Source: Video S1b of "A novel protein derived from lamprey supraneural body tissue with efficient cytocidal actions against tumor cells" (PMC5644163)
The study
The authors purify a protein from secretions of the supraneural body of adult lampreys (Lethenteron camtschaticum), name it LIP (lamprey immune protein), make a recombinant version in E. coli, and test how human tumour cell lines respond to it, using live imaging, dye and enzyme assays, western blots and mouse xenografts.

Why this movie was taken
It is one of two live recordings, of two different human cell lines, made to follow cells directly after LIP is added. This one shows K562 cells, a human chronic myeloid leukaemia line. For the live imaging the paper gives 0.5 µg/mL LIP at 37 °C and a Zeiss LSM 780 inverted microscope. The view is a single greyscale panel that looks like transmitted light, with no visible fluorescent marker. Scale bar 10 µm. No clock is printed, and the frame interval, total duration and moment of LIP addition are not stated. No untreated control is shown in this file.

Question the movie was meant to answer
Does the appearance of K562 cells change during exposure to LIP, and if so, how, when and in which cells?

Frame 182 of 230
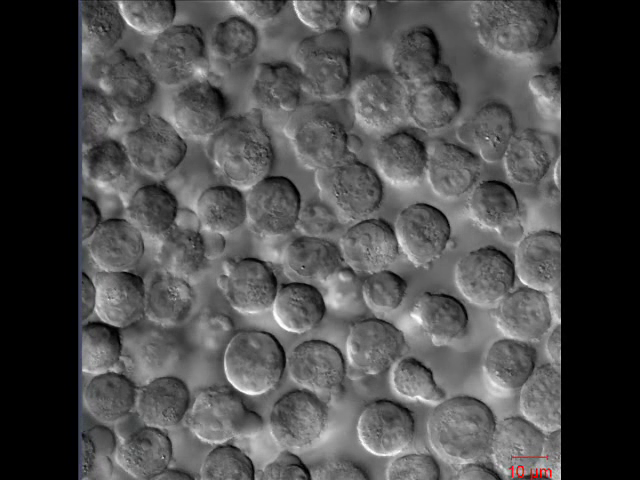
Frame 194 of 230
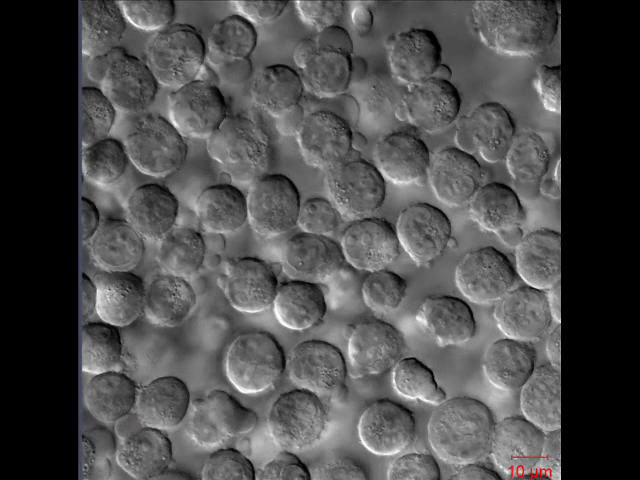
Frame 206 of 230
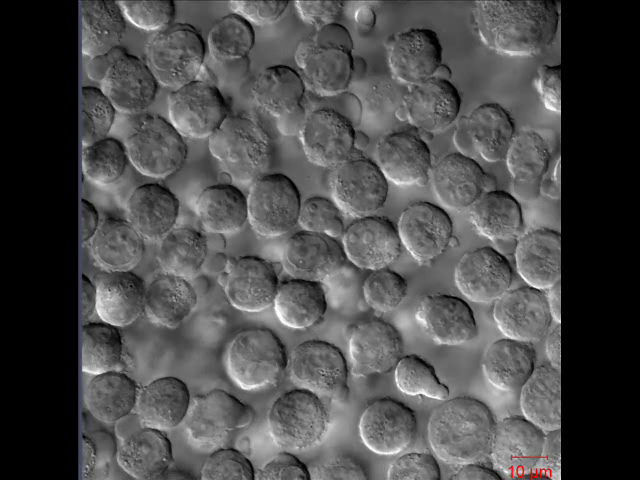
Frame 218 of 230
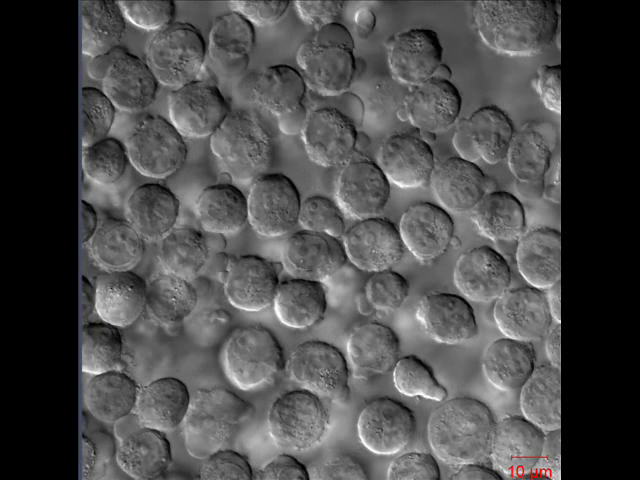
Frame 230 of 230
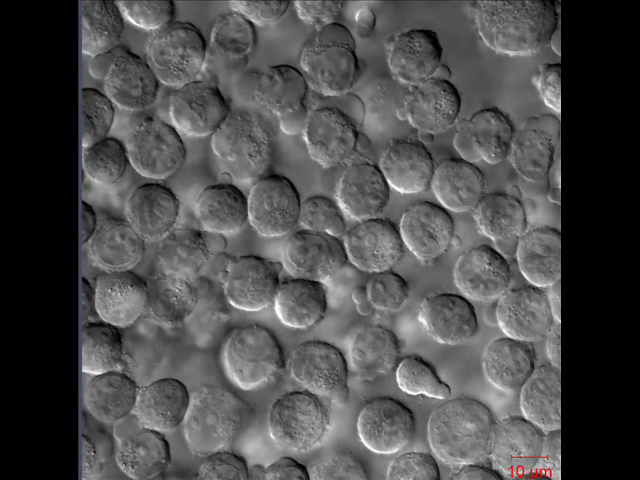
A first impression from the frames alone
Blebbing cell fades while its outline remains, a possible transition to leakage. After carrying knobs, spheres and changing lobes, this cell becomes broader, rounder and much paler, while an adjacent cell stays contrasted. The notes measured a loss of about a third in edge contrast. In DIC-like contrast, loss of cytoplasmic density would lower edge contrast, so this may be dilution or escape of cytosol after a long blebbing phase. It is one of the few candidates for a step beyond blebbing. Flattening or leaving focus remains possible.

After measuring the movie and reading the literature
One blebbing cell balloons and turns pale
Late in the movie one of 41 tracked leukaemia cells, after long blebbing, swaps its old lobe for a large new bleb and loses edge contrast without its edge getting blurrier, but the movie cannot show whether it leaked, took up water or only changed shape.

What the movie cannot test comes first: there is no dye, no phase measurement, no z-stack and no untreated control, so leakage is untested here. The one indirect test, whole-cell integrated DIC signal, gave 0.90 of frame 194, inside the control range and above the cell's own values at frames 117 and 171; it is too noisy to decide, but it does not support a loss.

What is seen: the lower-left cell starts as a smooth sphere, grows knobs by frame 50-70 and shifting lobes from about frame 118. From 194 to 230, about six real exposures, its rim contrast falls stepwise to 0.56, the lowest of 41 tracked cells (others' median 0.93), while whole-field contrast hardly moves. At the lower-left edge, away from the old lobe, amplitude at 230 is 0.48 of frame 171 at the same edge width, second lowest of 41, and 0.72 of frame 194 with the edge sharpening. One of 41 cells fades below 0.75 of frame 194 without its edge widening: this one.

Several results cut this down. Frame 194 is a flattering baseline, because a thick lobe had just risen. Against frame 117 the loss is 24% and ordinary (edge rank 22 of 41). The outline does not simply remain: a new large bleb opens at the lower left at frames 207-212 and becomes the outline, while the old lobe subsides. The late edge is therefore not the same membrane, and a weak sharp edge is what a bleb margin would give. Fine detail halved and the edge blurred between about 171 and 206, near two jumps between exposures, so a change in the plane cut through this cell remains possible, though progressive defocus during the fade is disfavoured.

I favour ballooning and thinning (about 45%) over leakage (25%) and movement or tilt (25%). The fade begins about an exposure before the bleb is clear, and 14% more area (one hand outline) would not by itself explain the fall in the central profile; both count against my reading.

The general biology is in the source paper: balloon-like shapes and disintegration cited to this video, swelling, blebbing and subsequent lysis, and LDH and cell proteins in the K562 medium. Fig. 8 and the three supplements show no K562 imaging. Phase imaging and dye studies describe the same order in other cells. The MCF-7 movie, 0 of 1, shows no fading body. What is left as new is one cell's timing, too little to carry a mechanism.

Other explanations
1. Leakage of cytosol (about 25%). For: progressive and cell-specific over 6 exposures; at equal edge width the lower-left amplitude is 0.48 of frame 171; K562 proteins and LDH appear in the medium in bulk at 12 h. Against: integrated signal not reduced against controls or against frames 117 and 171 (weak test); edge amplitude against 117 is ordinary, rank 22 of 41; no dye; the edge compared is a new bleb edge, not the same membrane.
2. Movement in z, tilt or overlap (about 25%). For: fine detail halved at 182-206 and the edge was blurred at 194 (5.5 px) after jumps at 183 and 188, so the plane through this cell did change shortly before; crowded layer, no z-stack. Against: during the fade the edge sharpens, fine detail is flat and most neighbours hold contrast. This opposes progressive defocus, not tilt or a different slice.
3. Display scaling or compression (about 5%). Whole-field contrast is stable.

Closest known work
Nearest: PMC5644163 (source, opened in passages): states the swelling-blebbing-lysis sequence and shows K562 leakage in bulk. Left as new: only the timing and form of the fade in one cell.
PMC6537362 (opened, passages): same protein; swelling and bursting of target cells, LDH efflux, liposome leakage; no single-cell fade in the passages read.
PMC6994697 (opened, passages): phase imaging of lytic death in DU-145, LNCaP and PNT1A; persistent large or multiple small blebs and swelling before membrane rupture, with cell mass density measured. Same form and the assay needed here; other cells and triggers.
PMC5682879 (opened, passages): pyroptotic macrophages; permeability and swelling, then loss of cytosolic fluorophores 4-5 min later. Same proposed order, shown by dyes; other trigger.
PMC5605768 (search abstract only): another lamprey pore-forming protein.

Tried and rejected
Spectral DIC integration: streaked, unusable per cell. Whole-cell integrated DIC: control cells drift widely, about 0.5 to 1.6 for 230/194, because of out-of-focus neighbours, so it neither proves nor disproves mass loss. Pale cell near (378,105): fades at 171-187 beside a jump and with an out-of-focus glow, not counted. g2: lost contrast earlier; g3: overlapped, edge widens; n30: edge widens by 1.5 px; none counted as repeats. My first claim that the edge narrowing alone argues against z-movement was too strong: the edge was sharp at 171, blurred at 194, sharp again at 230.

